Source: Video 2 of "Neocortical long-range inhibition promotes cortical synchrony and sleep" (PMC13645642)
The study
The authors use intersectional genetics to target Sst-Chodl cells, sparse GABAergic neurons that co-express somatostatin and chondrolectin. They record and manipulate these cells in mice and ask how they relate to arousal, cortical rhythms and sleep.

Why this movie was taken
It is the recording before drug from a head-fixed mouse with a Sst-Chodl cell that expresses an excitatory DREADD (a receptor switched on by the drug CNO); no CNO has been given yet. Top left: face video, with an inset drawing of the pupil (outlined in yellow). Top right, red frame: two-photon calcium image (GCaMP, brighter when calcium rises); it is blank in the first frame. Below: scrolling traces of pupil size (labelled Pupil Area %, an arousal measure) and the cell's calcium signal (red, DF/F). The blue line marks the current moment, from about 1320 to 1520 s, so the traces also show times before and after it. The pupil axis range can change. No scale bar; exact mouse line not stated.

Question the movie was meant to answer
Before the drug, is there any relation between the cell's calcium activity and pupil size, and if so, what is it?

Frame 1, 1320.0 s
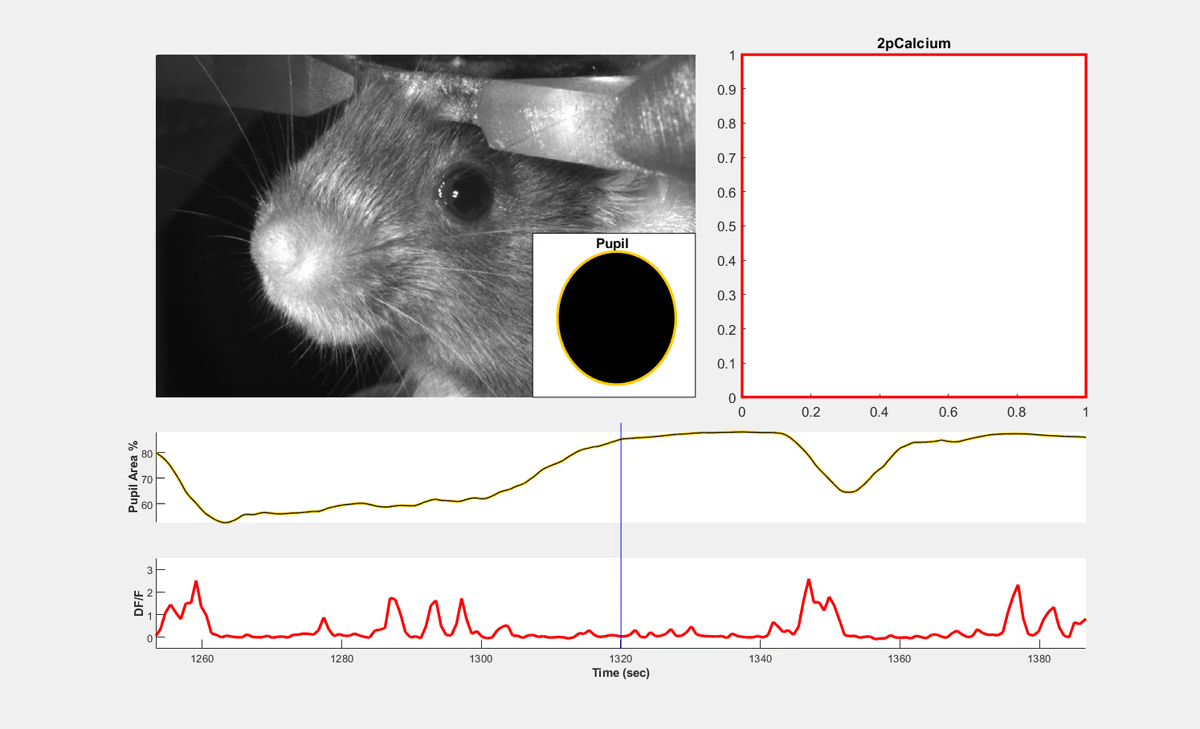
This awake, head-fixed mouse shifts spontaneously between arousal states. Its pupil reports them because, under steady light, locus coeruleus and other arousal systems promote dilation by driving sympathetic output to the iris and restraining the parasympathetic constrictor pathway. The recorded Sst-Chodl neuron is a rare cortical GABAergic cell. In other work, this class also makes neuronal nitric oxide synthase, sends unusually long axons and is active in sleep. Spiking admits calcium, which GCaMP reports as slower transients. Without CNO the DREADD should be idle, so this recording tests the cell's natural coupling to arousal.

At 1320 s the mouse is probably in a high-arousal state: its pupil has widened from about 60% to 85% over some 20 s, its eye is open, and the neuron has stayed near baseline since about 1305 s. Earlier, the cell fired transients as the pupil constricted near 1260 s and again while it stayed small. The trace ahead shows another burst near 1347 s during a constriction, but also one near 1377 s with the pupil still wide. This suggests an inverse but imperfect relation, and correlation alone cannot say whether the cell lowers arousal or responds to its fall. The calcium image is still blank, so activity comes only from the trace.

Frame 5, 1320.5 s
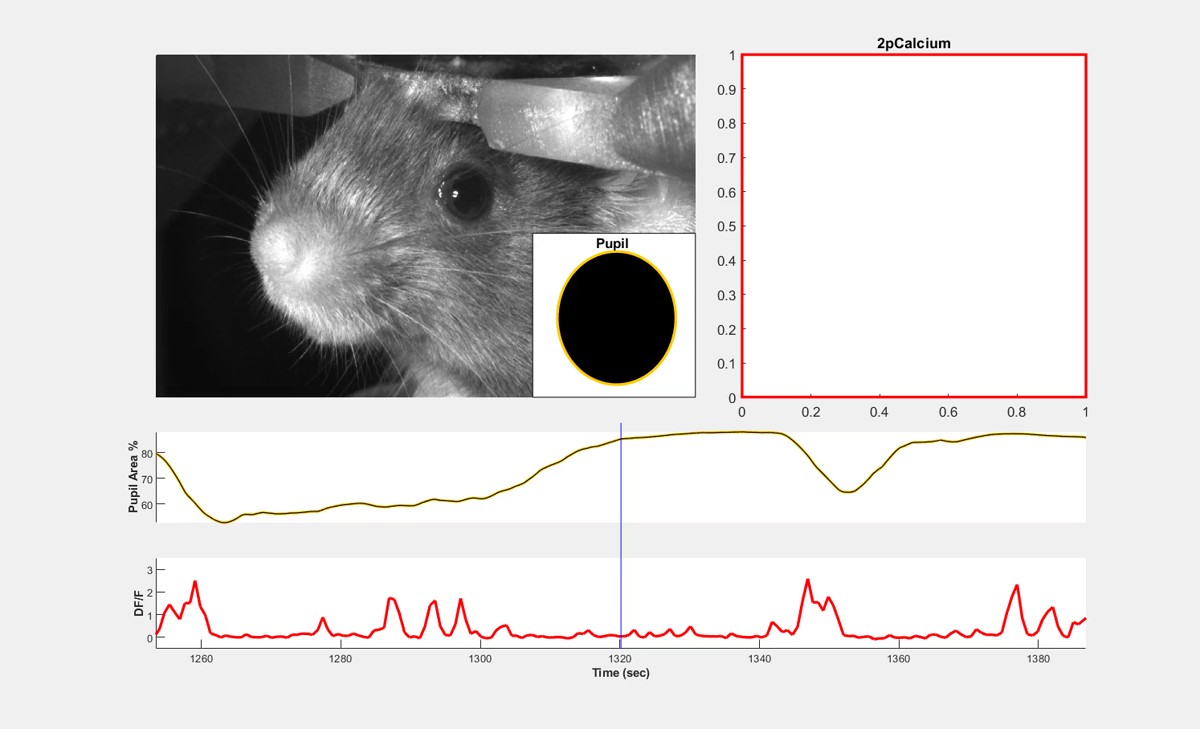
The mouse holds its high-arousal state, with no visible change in the animal or the cell over this half second. Its pupil stays wide at about 85%, where the earlier dilation is levelling off, and the Sst-Chodl neuron's calcium remains near baseline. That steadiness is expected, because the pupil swings in this recording unfold over several seconds to tens of seconds, probably reflecting slow shifts in neuromodulatory tone and the slow smooth muscle of the iris.

The quiet calcium trace means the neuron is not bursting strongly, but it does not prove silence, since GCaMP can miss isolated spikes. The pairing of a wide pupil with low calcium fits the inverse relation suggested earlier, but so short an interval adds almost no independent evidence. The calcium image is still blank, so the cell itself cannot yet be checked.

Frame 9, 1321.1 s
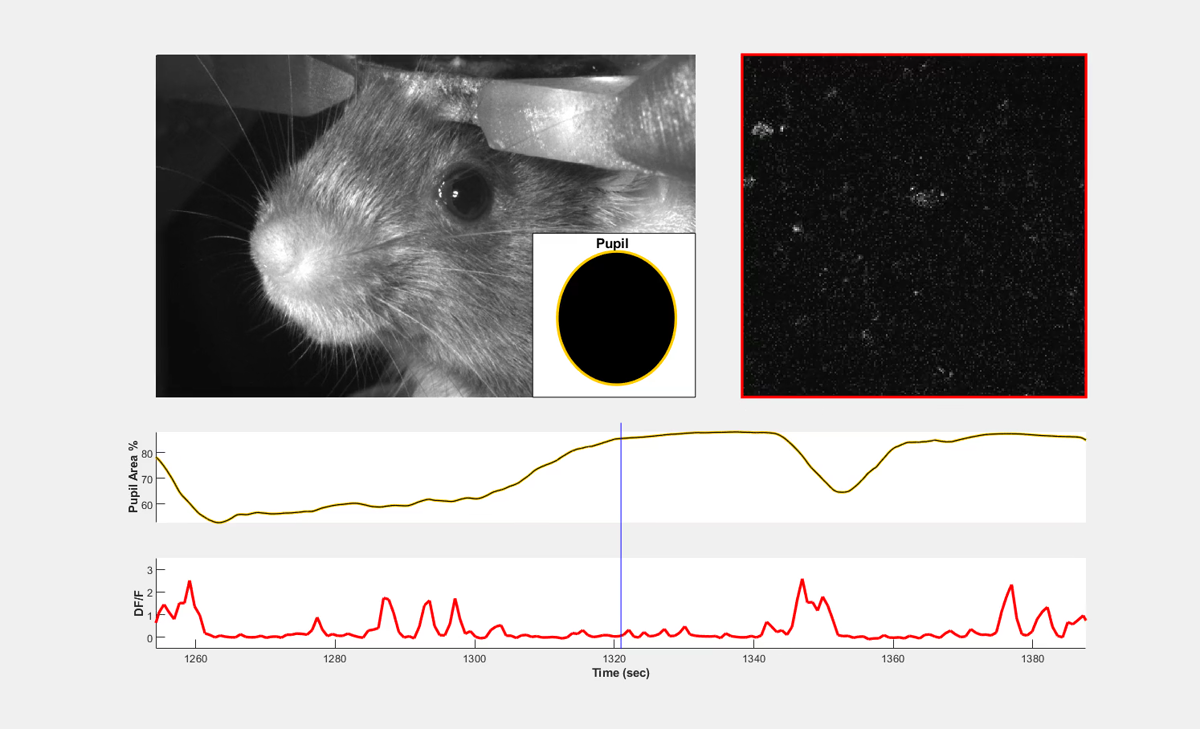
The Sst-Chodl neuron stays quiet while the mouse remains highly aroused, and its surroundings in cortex can now be seen. The calcium image has simply come on: DF/F stays near zero, so its appearance is not a calcium rise. The field holds only a few faint, soma-sized patches, one near the centre and another near the edge, as expected if GCaMP is confined to a sparse cell class. The central one is probably the recorded cell, though nothing marks it. Smaller specks could be cut-across dendrites or axons, or noise. Dim somata fit low resting calcium, when little GCaMP is calcium-bound.

The pupil holds near 85%. In the trace ahead, the cell's calcium climbs as the pupil begins to shrink around 1345 s and is back at baseline near the pupil's minimum, so this burst accompanies falling arousal more than the smallest pupil. The earlier small-pupil transients show that constriction is not required.

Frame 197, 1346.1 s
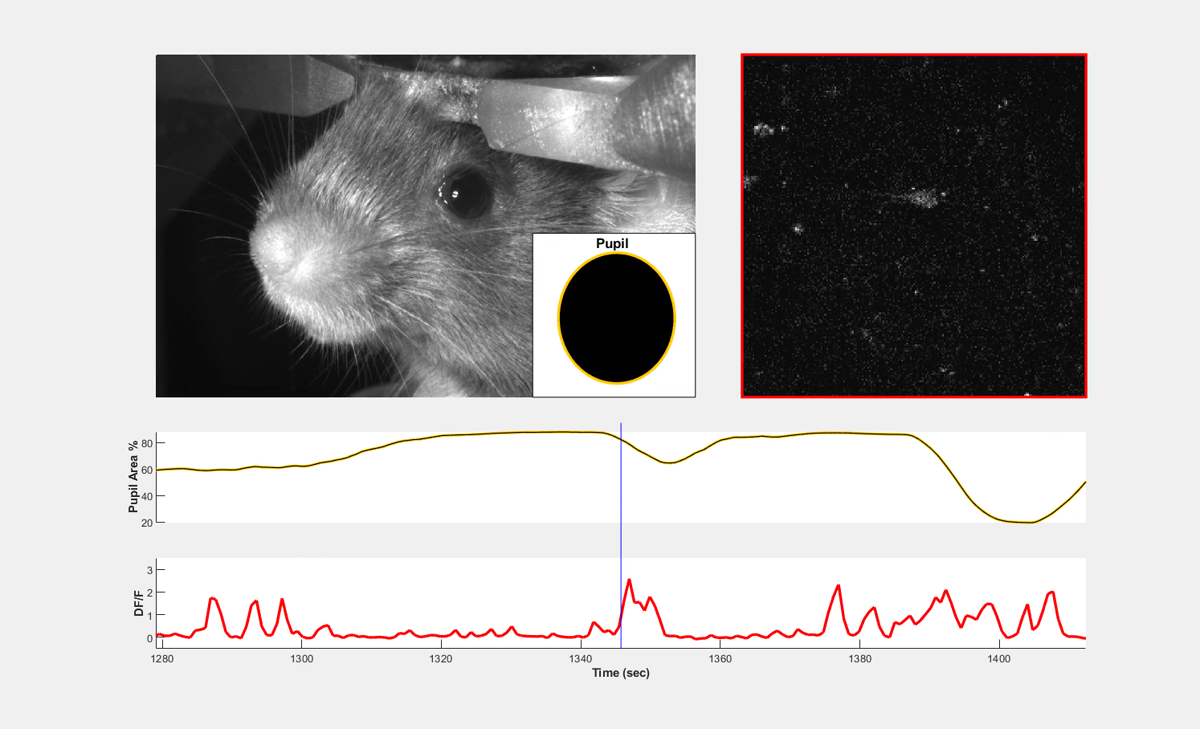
The Sst-Chodl neuron breaks a long quiet spell and starts to burst just as the mouse's arousal begins to fall. For about 20 s, the pupil held near 85-88% while DF/F showed only small bumps. A modest transient (about 0.65) then came at about 1342 s and mostly decayed, the pupil began shrinking a second or two later, and only now, with the pupil just above 80%, is calcium rising steeply.

The central soma has brightened and a faint process beside it now shows, while the other patches have not clearly followed. This supports it being the recorded cell and argues against a field-wide brightness change.

Withdrawal of neuromodulatory tone could release the cell from suppression while the iris relaxes more slowly. Here only the modest transient leads the constriction; the burst itself follows its onset by about two seconds, so nothing suggests that the burst starts it. The mouse's eye stays open, so this is probably a dip within wakefulness. The trace ahead offers a stronger test: a fall to about 20% by 1400 s, accompanied by repeated transients.

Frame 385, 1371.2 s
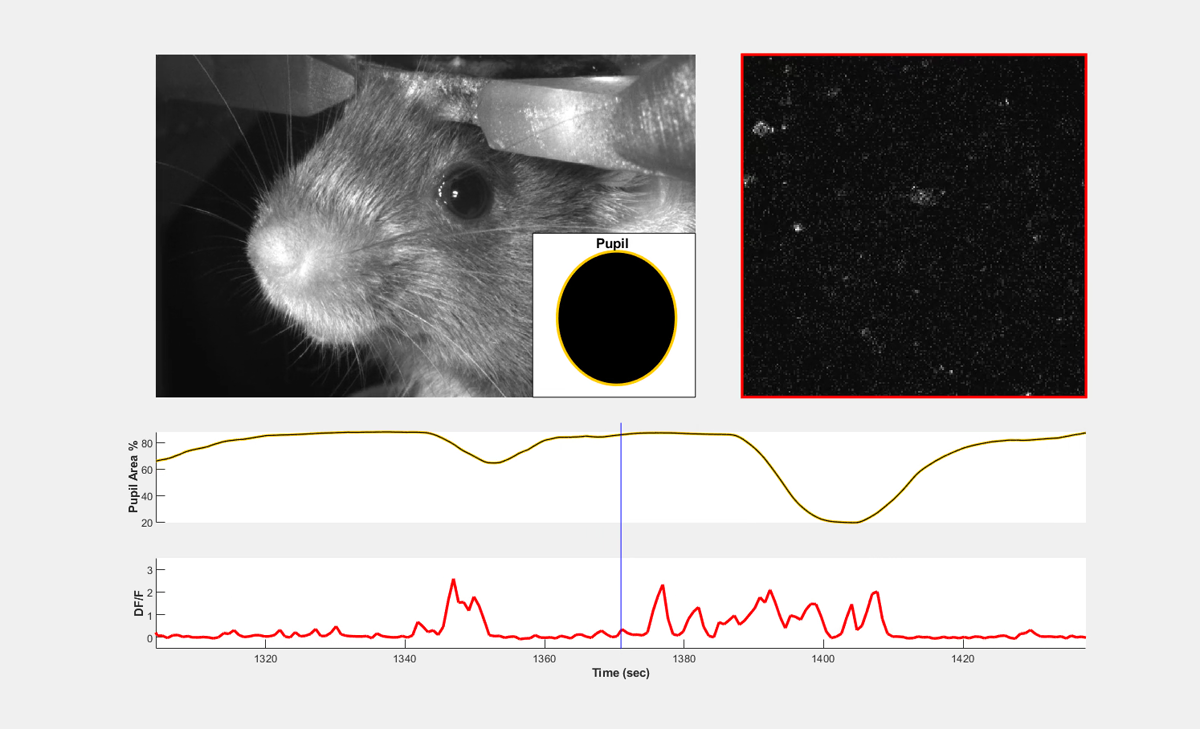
The Sst-Chodl neuron fires one compact burst during a brief fall in arousal, then falls quiet as the mouse rearouses. Calcium peaks near 1347 s at a DF/F of about 2.6, peaks again near 1350 s and is back at baseline by about 1353 s, just as the pupil bottoms out near 65%. The central soma flares during the burst and dims afterward while its neighbours stay much the same, which firmly supports it as the recorded cell.

Because GCaMP decays slowly, spiking probably stopped while the pupil was still shrinking. Returning neuromodulatory tone may therefore suppress the cell before the sluggish iris reopens. The pupil then recovers to about 84% within 10 s, and the snout blurs with movement partway through, consistent with renewed arousal. Calcium stays low through this recovery, apart from a small bump now with the pupil near 87%. The inverse relation holds here, but the cell tracks the falling phase better than pupil size itself.

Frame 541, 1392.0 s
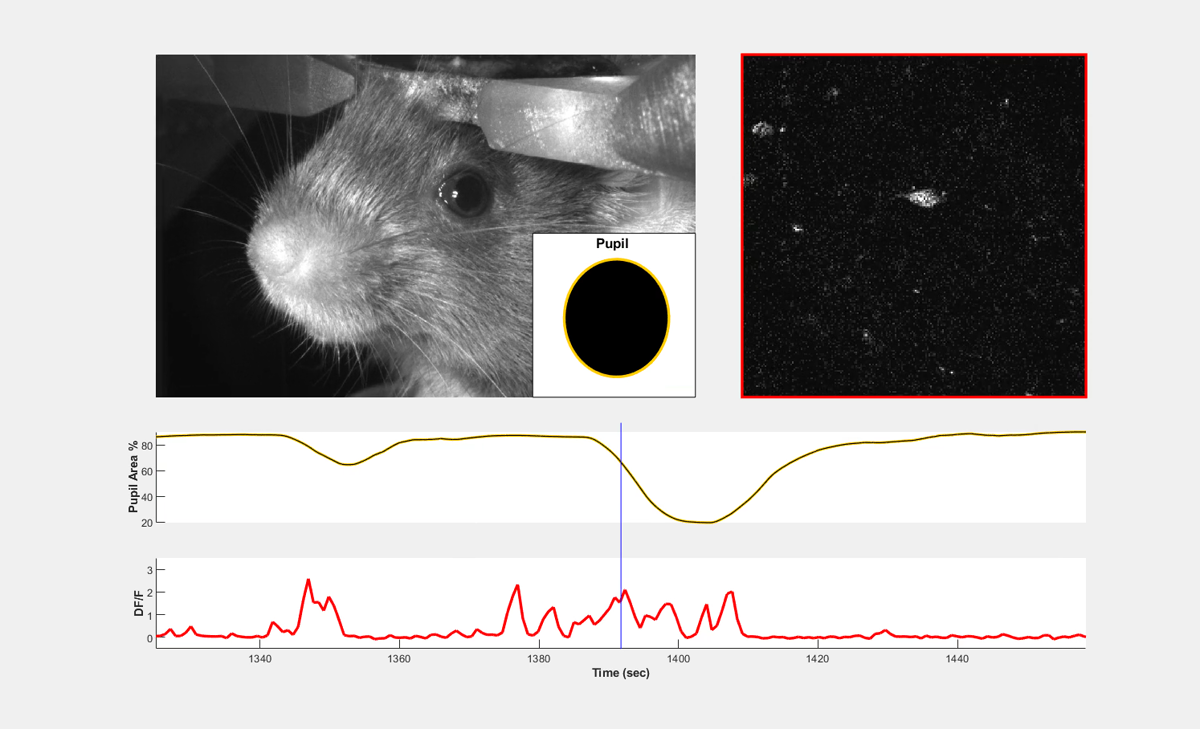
The Sst-Chodl neuron becomes active well before this larger fall in arousal, then stays active as the fall gets under way. It fires two separate transients, near 1377 s (DF/F about 2.3) and 1382 s (about 1.3), while the pupil is still about 87%, and calcium returns close to baseline after each. From about 1385 s calcium no longer returns to baseline. It climbs to about 2 as the pupil starts to shrink near 1387 s and drops to roughly 67%. The central soma brightens and dims with these transients, while its neighbours show no matching change.

The roughly 10 s lead is too long for iris sluggishness alone. Cortex may be drifting toward a quieter, more synchronized state before the pupil reports it, with waning neuromodulatory tone releasing the cell intermittently, then more continuously. Alternatively, the early transients are unrelated to the constriction. Either way, they weaken my claim that the cell tracks the falling phase. The mouse's eye remains open, so nothing here shows sleep.

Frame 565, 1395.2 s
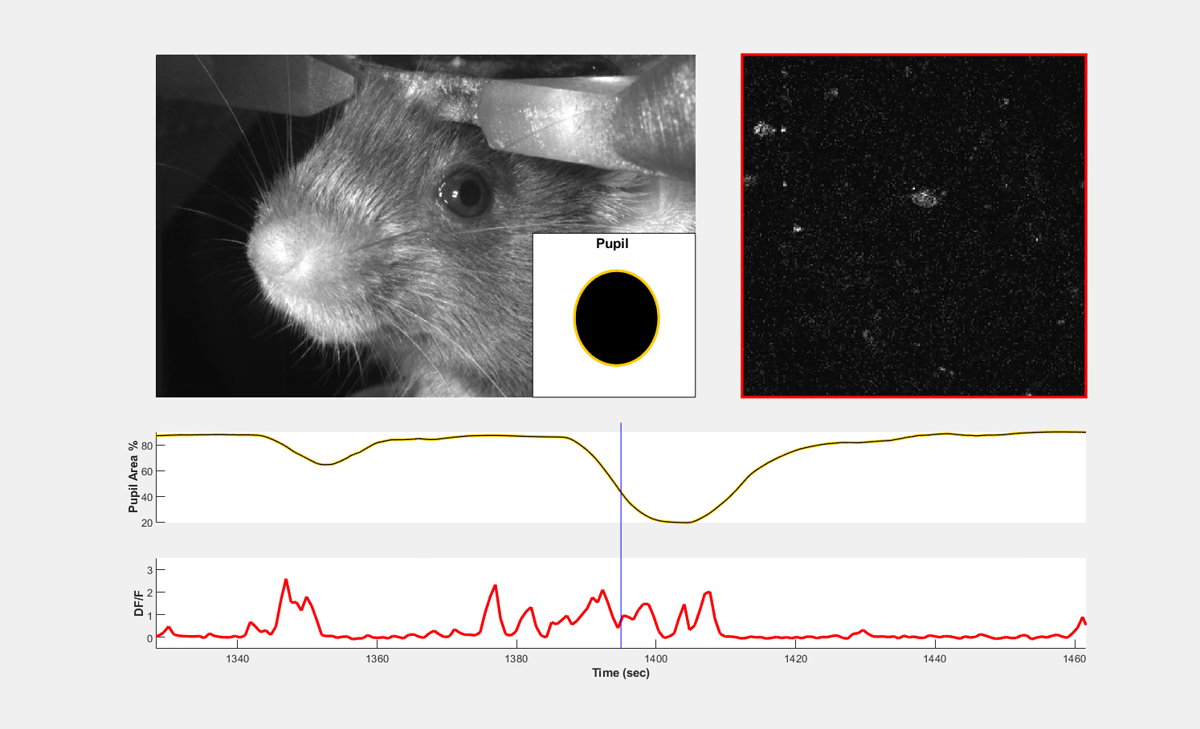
The mouse's arousal is falling at about its fastest, yet the Sst-Chodl neuron does not fire in proportion. Its pupil shrinks smoothly from about 67% to 43% in 3 s, while calcium peaks near DF/F 2.1 and drops to about 0.5 before turning up again. The central soma flares with a process beside it, probably a calcium-filled dendrite, then loses most of that brightness but stays nearly twice as bright as at rest, while its neighbours stay much the same. So rapid a decline means spiking slowed sharply or paused, although calcium stays above baseline.

Low arousal may therefore permit firing, while faster synaptic input or the cell's own adaptation after a burst divides it into separate bouts. The pupil, a slow summary of brain state, cannot distinguish these.

The trace ahead shows transients continuing through the pupil's minimum, with the last near 1408 s, after dilation has begun. My suggestion that returning arousal silences the cell before the iris reopens therefore does not hold for this larger episode.

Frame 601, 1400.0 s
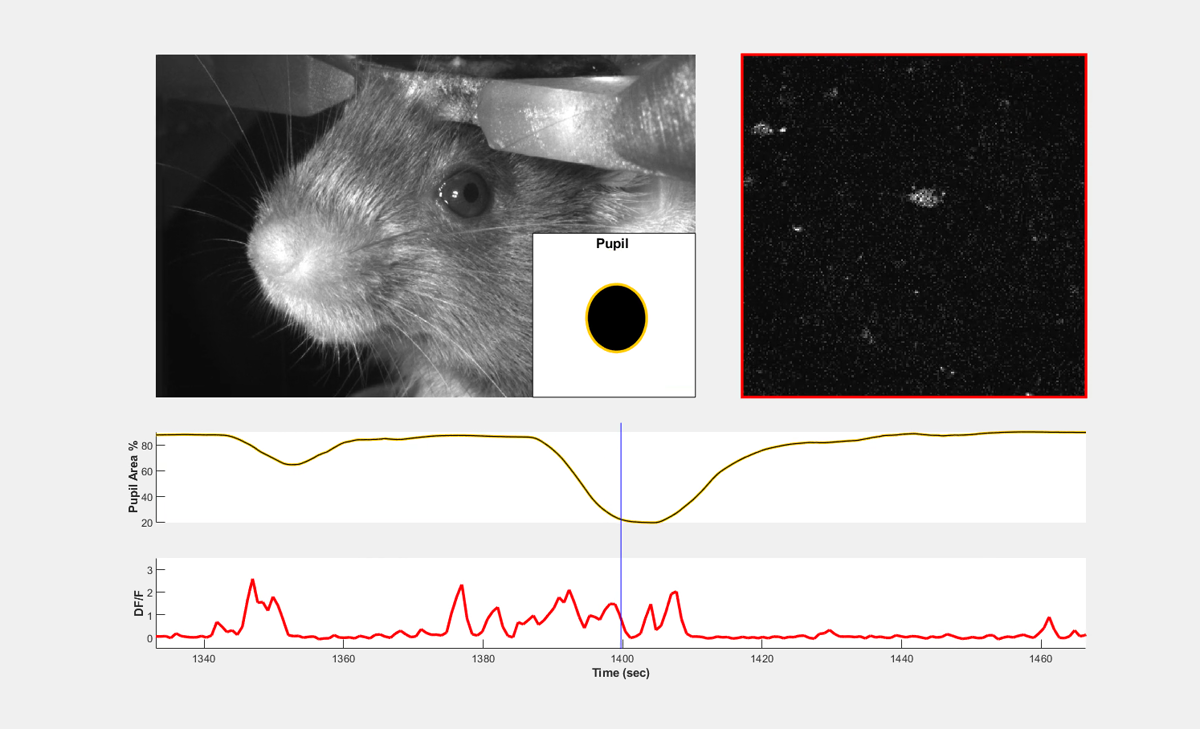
The mouse sinks close to its lowest arousal of this episode, and the Sst-Chodl neuron fires another bout on the way down. As the pupil slows from about 43% to 22%, calcium wavers near DF/F 1, rises to about 1.5 near 1398.5 s, then falls to roughly 0.7. The central soma brightens with this bout while its neighbours stay much the same. The slowing constriction suggests that parasympathetic drive and loss of sympathetic tone have nearly reached a new balance at the iris.

Calcium ahead touches baseline near 1401 s, with the pupil near 20%, before rising again. A small pupil therefore marks a state in which the cell is likely to fire, without setting its rate. Bouts seconds apart probably follow cortical input fluctuating within that state, or the cell's own recovery.

I leaned too heavily on the open eye: head-fixed mice can sleep with eyes open, so separating drowsiness from a brief sleep bout would need EEG.

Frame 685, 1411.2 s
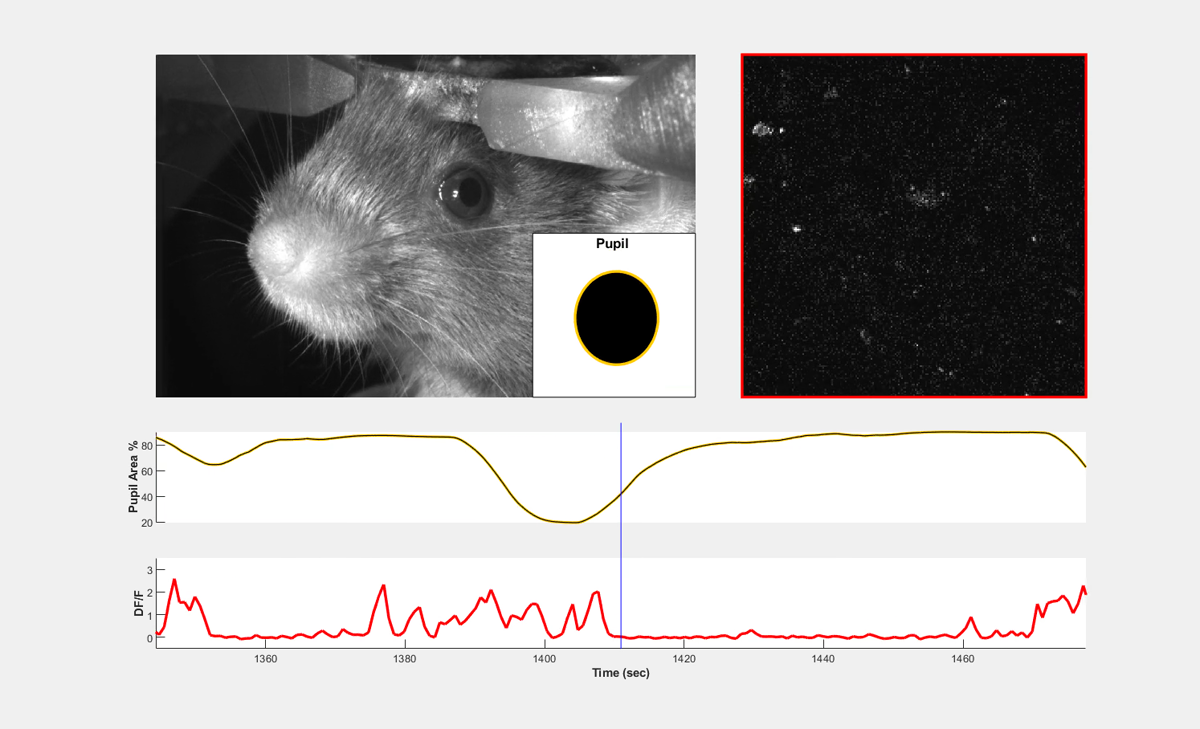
The mouse begins to rearouse, and the Sst-Chodl neuron fires its last strong burst just after that turn, then falls quiet. While the pupil sits at its minimum near 20%, calcium first touches baseline, then a transient of about DF/F 1.5 peaks near 1404 s. Dilation starts at about 1405 s, yet a larger transient (about 2) peaks near 1408 s and is gone by about 1410 s. The central soma brightens with each transient, showing a process beside it, and ends as a dim outline.

Spiking therefore probably stopped two to three seconds into dilation, perhaps when returning neuromodulatory tone or a change in cortical input crossed a threshold. The pupil has reached only about 42%, a size at which the cell was still active on the way down. This refines my last note: a small pupil does not by itself mark a permissive state, because the direction of the arousal change matters too. The trace ahead stays nearly flat for some 50 s as the pupil widens.

